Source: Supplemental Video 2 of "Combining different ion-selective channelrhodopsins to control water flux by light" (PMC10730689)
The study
The authors use Xenopus laevis oocytes, injected with cRNA to make foreign membrane proteins, to study water movement across the cell membrane. They test whether light-gated ion channels, together with the water channel aquaporin-1 (AQP1), can be used to influence it.

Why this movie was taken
It is a preliminary test of AQP1 itself, with no light-gated channel expressed. Two whole oocytes lie side by side. The right one was injected with 5 ng of mammalian AQP1 cRNA; the left one is a control injected with water. Both were kept in ND96 buffer at 16 °C for 2 days, then filmed in a hypotonic bath (pure water). Greyscale images from a Leica DMi8 microscope; there is no fluorescent marker, and the oocytes appear as dark discs on a pale background. The movie covers 1 min of real time, played 14 times faster; no clock is printed. The red scale at bottom right is 1000 µm.

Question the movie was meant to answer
How do the size, shape and integrity of an oocyte with AQP1 and a control oocyte compare over time in hypotonic medium?

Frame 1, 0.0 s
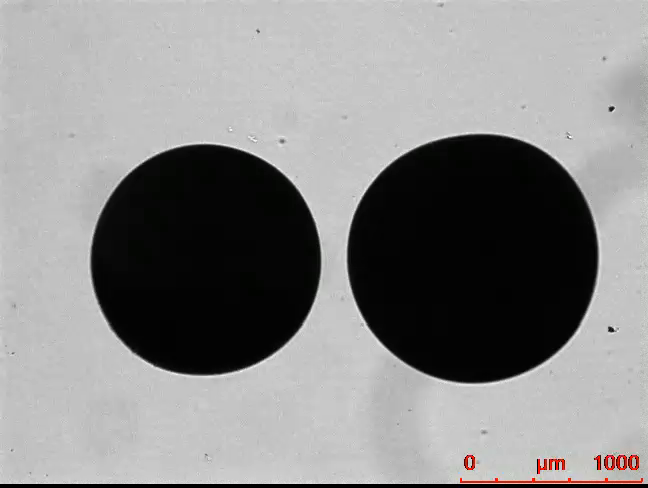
Each oocyte is a single giant cell, so packed with yolk and pigment that it blocks the transmitted light and shows only as a silhouette. Its plasma membrane is folded into microvilli, which hold spare area, and a fibrous vitelline envelope normally surrounds it, resisting stretch. Native oocyte membrane is known to be poorly permeable to water, which suits an egg laid in ponds. AQP1 changes that: it assembles as a tetramer, each subunit with its own pore that passes water but not ions. It does not pump; water follows the osmotic gradient, here from pure water into cytoplasm of roughly 200 mOsm. The experiment therefore asks how fast each cell gains volume, and whether its membrane and envelope withstand it.

Both cells are intact now, with sharp, continuous edges and no escaping yolk. The control is almost circular, about 1.27 mm across; the AQP1 oocyte is about 1.38 mm, which for a sphere means nearly 30% more volume. It may already have swollen before filming began, but oocytes vary naturally in size, so one frame cannot decide. Its outline is also slightly flattened on the upper shoulder facing the control, perhaps from uneven tension or simply its original shape. Change within each cell will be the real test.

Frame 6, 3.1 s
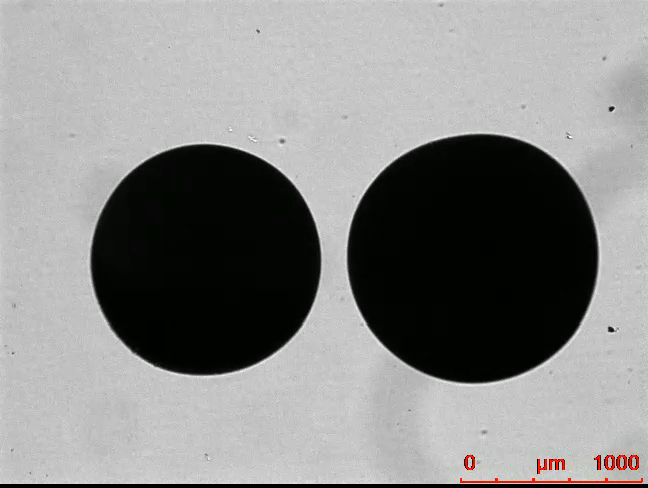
Neither oocyte changes over these three seconds, and this says nothing yet about whether AQP1 is working. Both outlines, the AQP1 cell's flattened shoulder and even small specks in the bath hold exactly the same places, so the camera has probably recorded one moment that is simply being held. The interval therefore samples neither swelling nor the strength of the surfaces.

In other studies, AQP1 raises oocyte water permeability to about 0.02 cm/s, roughly ten times or more that of controls. Against about 200 mOsm, that would move the cell surface outward by a little under 1 µm per second, adding some 4 µm to the diameter in this time. The control would gain far less. Water is therefore probably already entering the AQP1 oocyte, but only the next recorded picture can show it.

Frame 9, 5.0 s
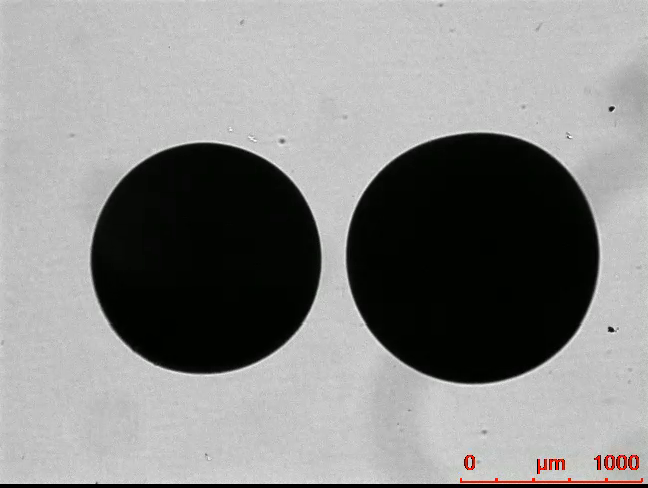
The AQP1 oocyte is taking up water: its edge has moved outward on nearly every side, adding about 10 µm to its diameter, or a little over 2% to its volume. The control's diameter changes by less than 1 µm. It only moves by some 8 µm as a whole, while specks on the dish stay put, probably nudged by a slow current in the bath. Drift shifts opposite edges together, whereas swelling pushes them apart.

The gain arrives as one step after a run of identical pictures, so it is probably the growth accumulated over about 5 s rather than a sudden burst. Spread over that time, the surface advances by about 1 µm per second, close to what working AQP1 pores should allow. Unfolding microvilli probably supply the little extra surface needed. Both outlines remain smooth, with no leakage, and the flattened shoulder persists.

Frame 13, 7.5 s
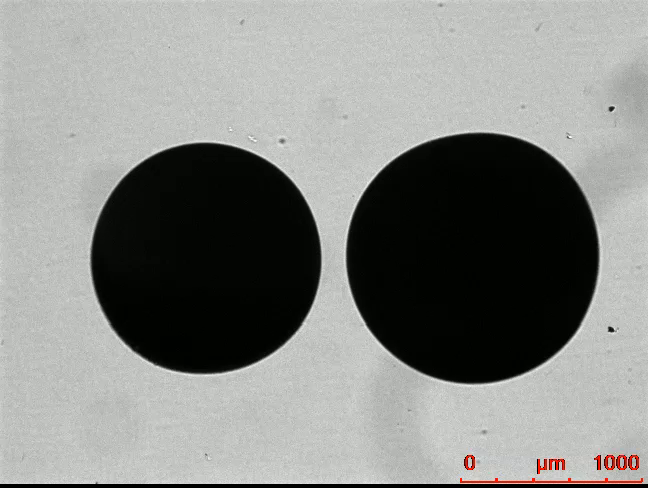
Neither oocyte changes over these 2.5 s. The AQP1 cell stays about 1.39 mm across and the control about 1.27 mm, with the gap between them and the flattened shoulder unchanged. The image grain is renewed during the interval, yet no edge moves, so this is probably the 5.0 s picture still being held.

The pause therefore doesn't mean that water entry has stopped. Water is probably still crossing the AQP1 cell's membrane at much the same rate, because a gain of about 2% in volume barely dilutes the cytoplasm and leaves the osmotic gradient nearly full. For the same reason the smooth outlines cannot tell us whether either surface is weakening.

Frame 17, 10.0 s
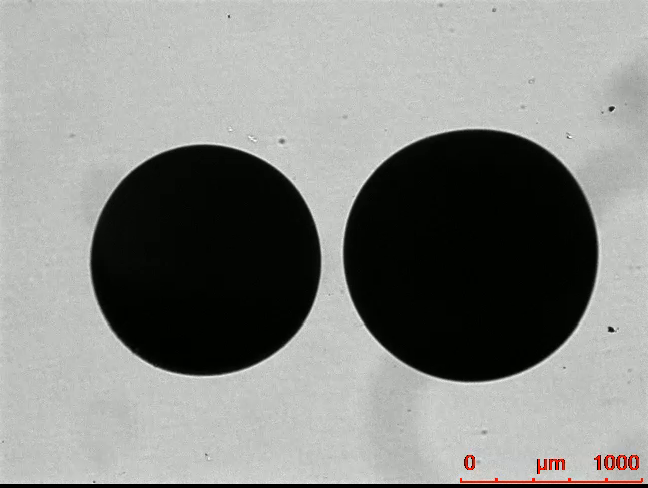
The AQP1 oocyte swells again by the same amount as before, while the control's diameter changes by well under 1 µm. The AQP1 cell gains about 10 µm, almost equally in width and height, or a little over 2% in volume, and reaches roughly 1.40 mm. Since the start it has gained about 20 µm, so its surface has advanced at a steady 1 µm per second. Two equal steps in a row fit water entering through AQP1 under an osmotic gradient that has hardly weakened.

The AQP1 cell also shifts up and toward its neighbour by nearly 20 µm, so the narrower gap between them reflects movement as well as growth. The control moves down by about 10 µm with its diameter unchanged; both were probably nudged by the bath. Even growth in both directions suggests the envelope is yielding uniformly around the cell. Both outlines remain continuous, with no yolk escaping.

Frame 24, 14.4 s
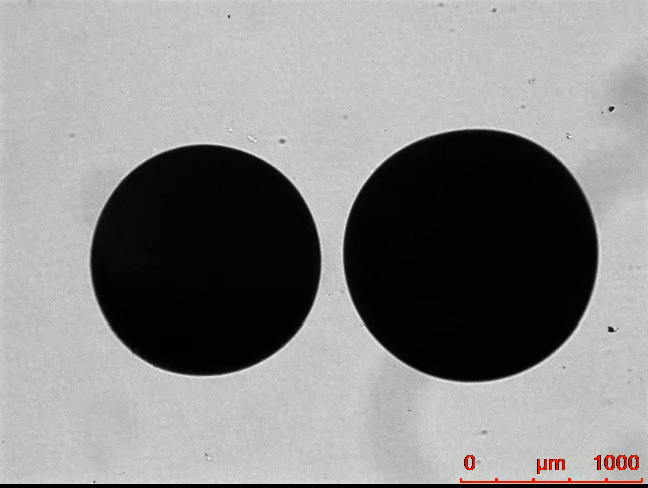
Neither oocyte changes over these 4.4 s. The AQP1 cell stays about 1.40 mm across and the control about 1.27 mm, with both positions and the flattened shoulder unchanged. Specks in the bath are equally still, so this is probably the 10 s picture being held and not a real slowing.

Underneath, water is probably still entering through AQP1 at about 1 µm of surface advance per second, which would by now have added another 8-9 µm to the diameter. There is little reason for inflow to fall so soon. A gain of about 4% in volume dilutes the cytoplasm only slightly, and the envelope's tension is probably small beside the several atmospheres that such an osmotic difference represents. If that view is right, the next picture should show the accumulated growth all at once. Whether either surface has begun to fail cannot be judged from a held picture.

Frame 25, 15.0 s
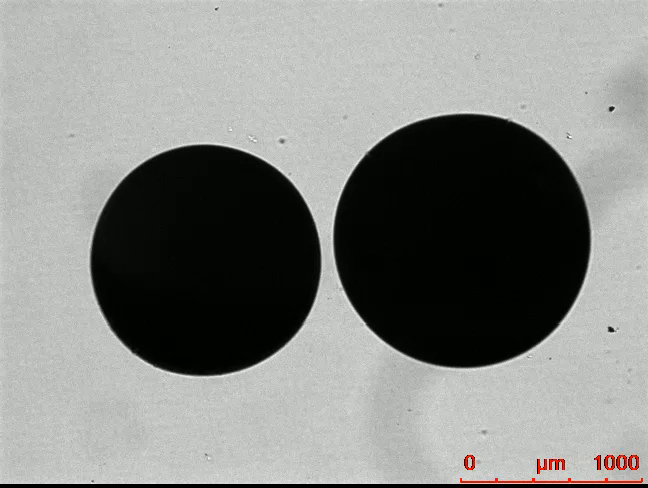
The AQP1 oocyte keeps swelling, while the control stays at about 1.27 mm. The AQP1 cell gains another 10 µm or so, reaching roughly 1.41 mm. Its total gain is now near 30 µm, about 6-7% in volume, so its surface has advanced at close to 1 µm per second, as working AQP1 pores predict. Equal gains near 5, 10 and 15 s, with nothing changing in between, mean that pictures arrive only about every 5 s and that inflow is steady.

The cell also moves some 95 µm, up and toward its neighbour, while the control and the specks on the dish stay put. Its outline changes at the same moment: the bulge on the side away from the control shrinks by about a third, and new small irregularities come into view along the edge. The cell has therefore probably rolled, showing a different profile, although rising internal pressure may also be evening out the surface. The flattened shoulder is only slightly fuller. The displacement causes most of the narrowing of the gap. Neither cell leaks yolk.

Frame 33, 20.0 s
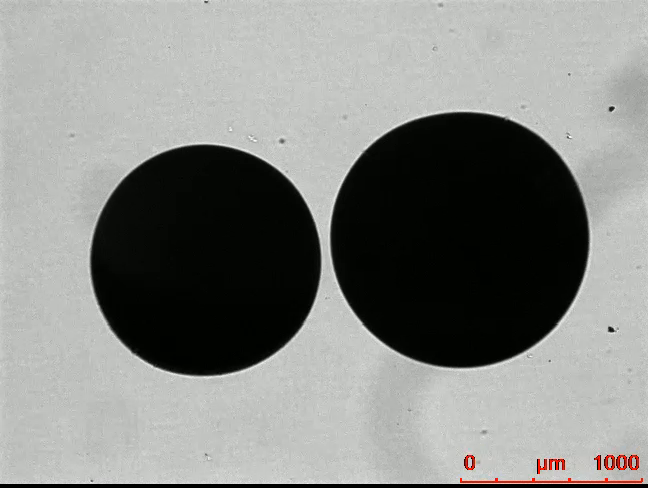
The AQP1 oocyte continues to take up water at a nearly steady rate. It gains about 10 µm in diameter, in both width and height, and is now about 1.42 mm across. Its total gain of roughly 40 µm is about 9% in volume, or 1 µm per second at the surface. That implies an apparent permeability of 0.02-0.03 cm/s, in the range reported for AQP1 oocytes. Diluting the cytoplasm this much would weaken the gradient by less than a tenth, so little slowing is expected.

The control is not quite watertight. Averaged around its whole edge, its diameter has crept up by about 2 µm since the start, roughly 0.5% in volume. That is close to what native membrane, some twenty times less permeable than its neighbour's, should admit.

The gap narrows mostly because the AQP1 cell drifts. Its smooth, leak-free outline shows its surface still accommodating about 6% more area, probably by unfolding microvilli as the envelope stretches.

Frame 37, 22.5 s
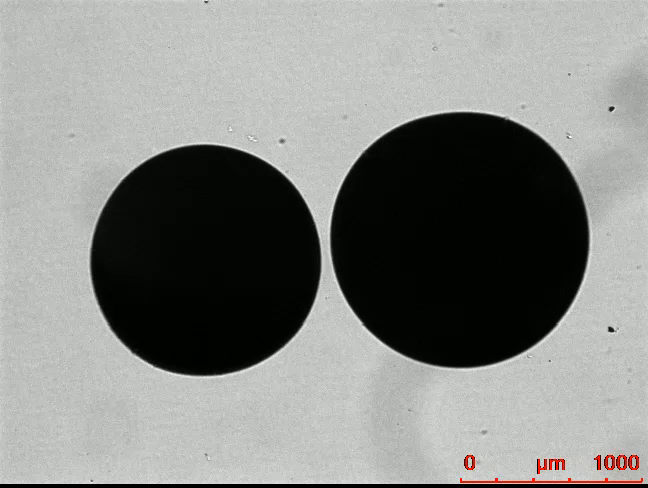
Neither oocyte changes over these 2.5 s: the AQP1 cell stays at about 1.42 mm, the control at about 1.27 mm, and both outlines keep their shape. This says little about water flow or about how close the surface is to failing. The image grain is renewed at 22.5 s, yet neither cell's edge moves and the loose particles in the bath are equally still. The picture recorded at 20 s is therefore probably still being held.

Underneath, water is probably still entering through AQP1 at much the same rate, since a 9% volume gain leaves most of the osmotic gradient in place. Each further second should stretch the envelope and unfold more of the microvillar reserve, so the load on the cell's surface is presumably rising even while the picture stands still.

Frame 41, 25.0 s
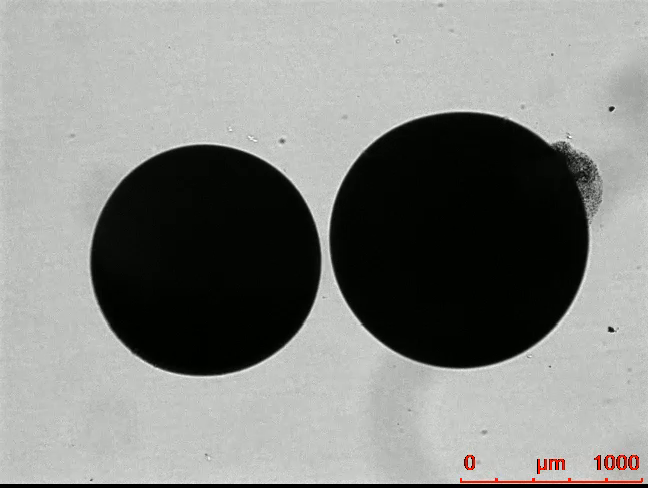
The AQP1 oocyte has ruptured. Its surface has given way on the upper shoulder away from the control, and a granular plume about 0.5 mm long and 130 µm deep spills out. The grains are probably yolk platelets with some pigment granules, now spread thinly enough to pass light. The plume's rounded front could be cytoplasm still holding together, or part of the envelope confining it.

The cell's diameter stays near 1.42 mm, without the usual 10 µm gain. The plume is probably only about 1% of the cell's volume, so its loss could offset much of the recent inflow. Water entering through AQP1 presumably raised the internal pressure until the membrane and envelope failed at a weak spot. Failing after only about 9% visible growth suggests swelling began before filming, or that this spot was fragile. The control remains intact at 1.27 mm.

Loose particles jump again, supporting the 5 s picture interval, so the rupture occurred sometime between about 20 and 25 s.

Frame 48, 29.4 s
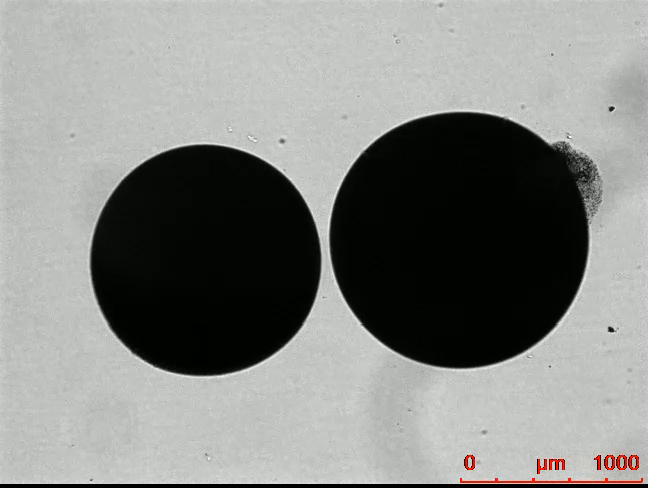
Neither oocyte changes visibly over these 4.4 s. The ruptured AQP1 cell stays near 1.42 mm with the same plume, and the control remains intact at 1.27 mm. This doesn't show that the leak has stopped: even individual grains in the plume and loose particles in the bath hold their places, which is unlikely for material in open water beside a pressurised cell. It fits the same recorded moment being held for about 5 s.

Underneath, cytoplasm is probably still being pushed out. AQP1 keeps admitting water wherever the membrane is intact, and the stretched envelope squeezes the contents toward the breach. In other work, Xenopus oocytes reseal wounds by calcium-triggered vesicle fusion and a contracting actin ring, but pure water supplies almost no calcium, so repair here is probably poor. The next picture, expected near 30 s, should distinguish continued outflow, which would enlarge the plume, from a breach plugged by yolk or resealed.

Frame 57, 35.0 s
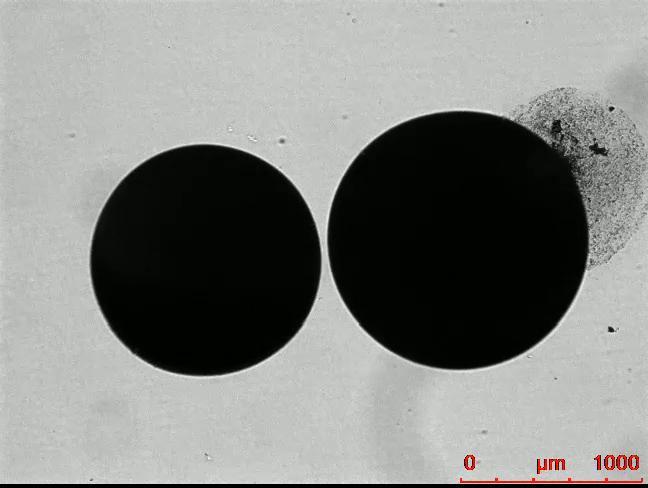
The AQP1 oocyte keeps discharging its contents, so the breach has been neither plugged nor resealed. The plume grows from about 0.5 to 1 mm long and from 130 to at least 460 µm deep, with steps at 30 and 35 s. It also becomes more transparent, so its grains are separating as they spread, and its larger area overstates the lost cytoplasm. A few dark clumps stay together, possibly pigmented cortex or aggregated yolk. The front is still mostly a smooth arc and frays only near the cell's upper surface. A layer of dense yolk spreading over the dish could make such an edge. A thin film around it cannot be excluded, though it would have to stretch enormously in 10 s.

The cell body itself keeps widening, by about 4 µm at 30 s and 7-8 µm more at 35 s, reaching about 1.43 mm. Water entering through AQP1 therefore probably still exceeds the outflow, perhaps because viscous, yolk-packed cytoplasm leaves slowly through a local breach while pores work over the rest of the surface. Flattening of the leaking cell could also widen it. The control stays intact at 1.27 mm.

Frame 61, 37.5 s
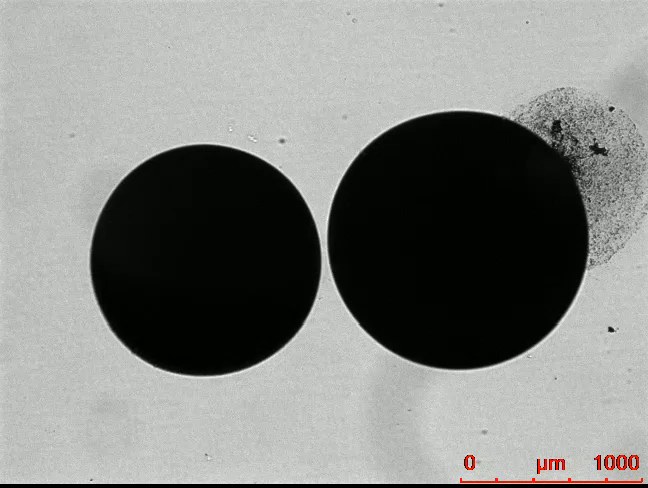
Neither oocyte changes visibly over these 2.5 s. The ruptured AQP1 cell stays near 1.43 mm and the control near 1.27 mm, still intact. The plume keeps the same front, and even its dark clumps and single grains hold their places, which again fits one recorded moment being held rather than a leak that has stopped. The widening since rupture rests on two successive pictures, at 30 and 35 s, so inflow probably does exceed outflow, although flattening of the cell could still mimic it.

Underneath, cytoplasm is probably still leaving through the breach, while AQP1 admits water across the remaining membrane. Small solutes should also be escaping at the wound, weakening the osmotic gradient there first, since diffusion across so large a cell takes far longer than a minute. The spilled grains remain distinct in pure water, as expected for yolk platelets, whose crystalline protein is known to dissolve in strong salt but not at low ionic strength.

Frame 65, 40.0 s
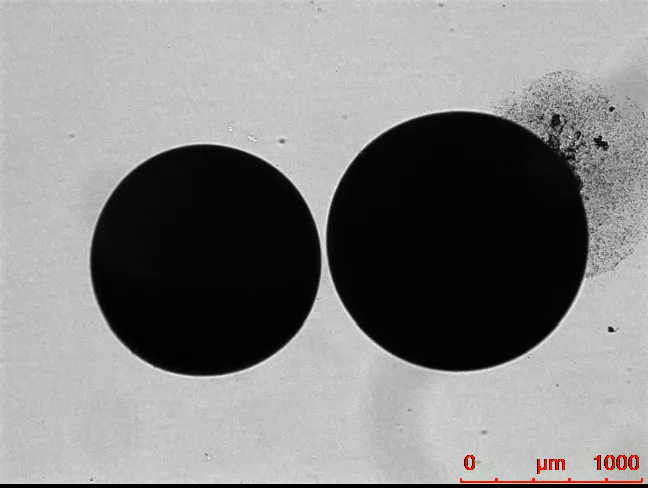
The ruptured AQP1 oocyte keeps losing cytoplasm, yet its body still swells. The plume's upper front advances by about 95 µm and its lower edge by about 40 µm, while the outer part runs beyond the field. Most specks near the cells barely move, so outflow from the breach probably drives this spread. Diffusion would shift micrometre-sized yolk platelets by only a few micrometres. The front frays as grains disperse, while dark clumps collect at the breach and the cell edge there turns ragged, perhaps as torn cortex and clotted yolk that narrow the exit without sealing it.

The body gains a further 7-9 µm in both width and height, reaching about 1.44 mm. This is the third successive picture since rupture with a clear gain, which supports inflow exceeding outflow. The net gain is about 1.5% in volume per 5 s, somewhat less than the 2% before the cell broke, as expected if AQP1 still admits water over most of the surface while some cytoplasm leaks away. Flattening of the leaking cell could mimic this in silhouette. The control remains intact at 1.27 mm.

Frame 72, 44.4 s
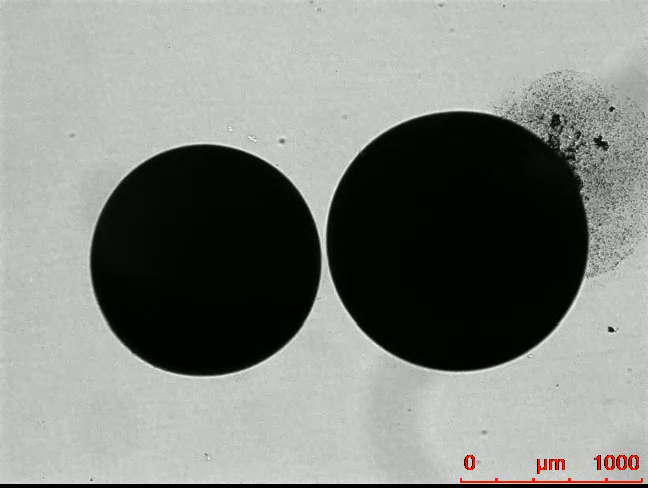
Neither oocyte changes visibly over these 4.4 s. The ruptured AQP1 cell stays near 1.44 mm and the control at 1.27 mm, while the plume's front, dark clumps and single grains all hold their places. This again fits one recorded moment being held, so it shows neither that the leak has stopped nor that the breach has sealed.

Underneath, water is probably still crossing the AQP1 cell's remaining membrane, driven by solutes deep in the cytoplasm that cannot diffuse out to the wound this quickly, while internal pressure keeps pushing yolk out.

The control is slowly taking up water too. Averaged around its whole edge, its diameter has risen by about 4 µm since the start, a little under 1% in volume, in small steps that never reverse. It is therefore far less permeable than its neighbour, whose silhouette has widened by some 60 µm despite leaking, but it isn't watertight.

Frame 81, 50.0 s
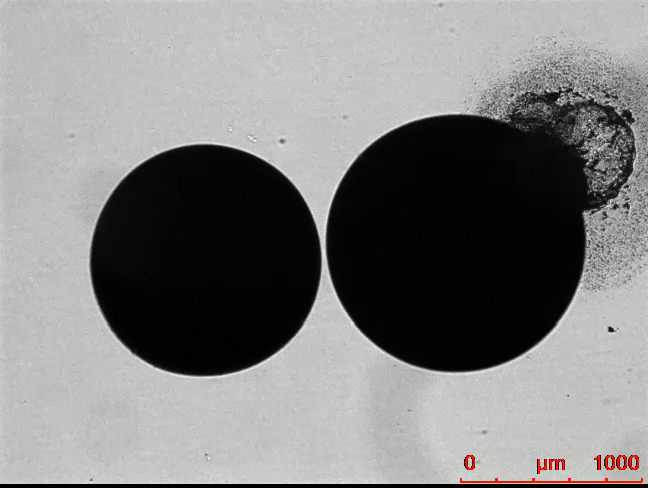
The AQP1 oocyte's breach now fails much more widely, and the cell begins to lose volume faster than it takes up water. At about 45 s the body is still swelling, by another 4-5 µm to its widest point, while opaque cytoplasm bulges roughly 80 µm through the wound and the surface beside it flattens. By 50 s, a rounded mass about 0.6-0.7 mm wide protrudes some 0.4 mm, pushing the older grains ahead of it. Its dark, clumpy rim is probably torn cortex and aggregated yolk carried outward. Its granular interior transmits light, so the contents there are thin or diluted with water. The rim could also be membrane or envelope around the mass, but its ragged edge argues against a sealed bleb.

Between 45 and 50 s the body shrinks for the first time since rupture, by about 18 µm to 1.43 mm, or nearly 4% in volume. Outflow now exceeds inflow. AQP1 probably still admits water, but the wider opening vents the pressure and the stretched surface recoils. The control remains intact at 1.27 mm.

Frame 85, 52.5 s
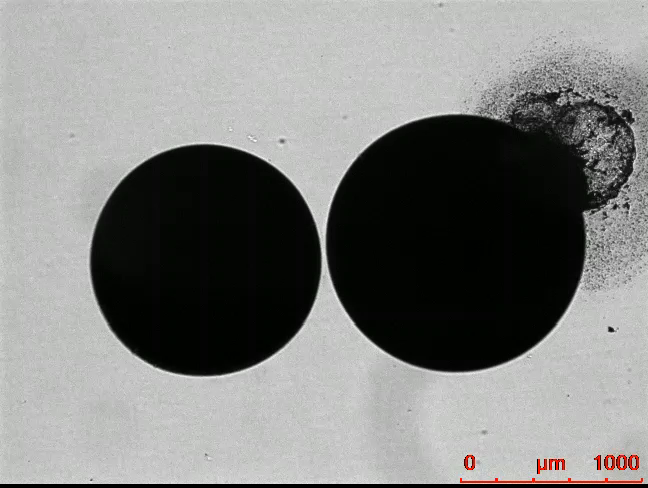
Neither oocyte changes visibly over these 2.5 s. The ruptured AQP1 cell stays near 1.43 mm, and the control is still intact at 1.27 mm. The protruding mass keeps its outline, and even its dark clumps and the loose grains hold their places, so this is probably the 50 s picture still being held. It cannot show whether the outflow has slowed or the shrinkage continues, and that shrinkage remains a single step.

Underneath, venting the cell's pressure should hardly slow water entry. A difference of 200 mOsm is equivalent to about 5 atmospheres, probably far more than the envelope's tension ever opposed, so AQP1 can go on admitting water wherever membrane and solutes remain. Faster loss through the widened breach explains the shrinkage better than a failing inflow. Losing nearly 4% while still gaining about 2% would mean roughly 90 nl expelled in 5 s, comparable to the 0.1 µl or so I estimate for the protruding mass.

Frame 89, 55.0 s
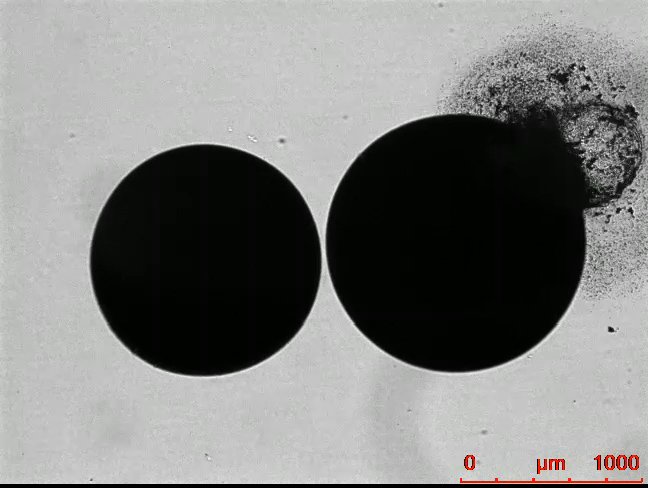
The AQP1 oocyte keeps emptying through the wide breach, and part of the protruding mass now breaks up. The lobe nearer the control loses its dark rim and becomes a dense cloud of separate grains, spreading about 140 µm along the cell's upper surface. Clumps from that rim are carried some 100 µm outward, while an opaque tongue, probably fresh cytoplasm, thickens beneath. No sealed membrane therefore encloses this lobe. The other lobe stays rounded and advances about 40 µm; fine curved lines along its edge could be folded membrane or envelope still holding it, or cohesive yolk.

The cell body regains about 3 µm in diameter, so the shrinkage at 50.0 s doesn't continue. Water entering through AQP1 may now roughly balance or slightly exceed the outflow, perhaps about 30 nl in 5 s, but a leaking cell can also flatten unseen. The control remains intact at about 1.27 mm: the bath that ruptured its neighbour has widened it by only about 5 µm, little more than 1% in volume.

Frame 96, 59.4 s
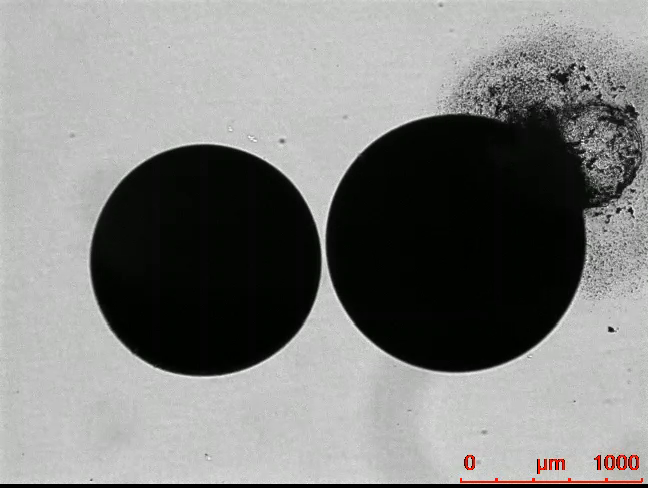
Neither oocyte changes visibly over these last 4.4 s. The AQP1 cell stays near 1.43 mm with its breach open, and the control is intact at about 1.27 mm. Even single spilled grains hold their places, so this is probably the 55 s picture still held, and it can't show whether the outflow has slowed. Underneath, AQP1 is probably still admitting water while cytoplasm leaves through the wound.

So far, the AQP1 oocyte swelled by about 9% in volume, then burst between about 20 and 25 s and never visibly resealed. The control crept up by only about 5 µm in diameter, as slow entry through native membrane should produce. Bullfrog oocytes behave alike: in dilute buffer, AQP1-expressing cells swelled and broke within minutes, while water-injected controls did not (PMC5936062). Both cells here were injected, so a needle wound alone is unlikely to explain the rupture, though it could have set the weak spot. The contrast fits AQP1 water entry, but one cell per condition cannot exclude a fragile oocyte.

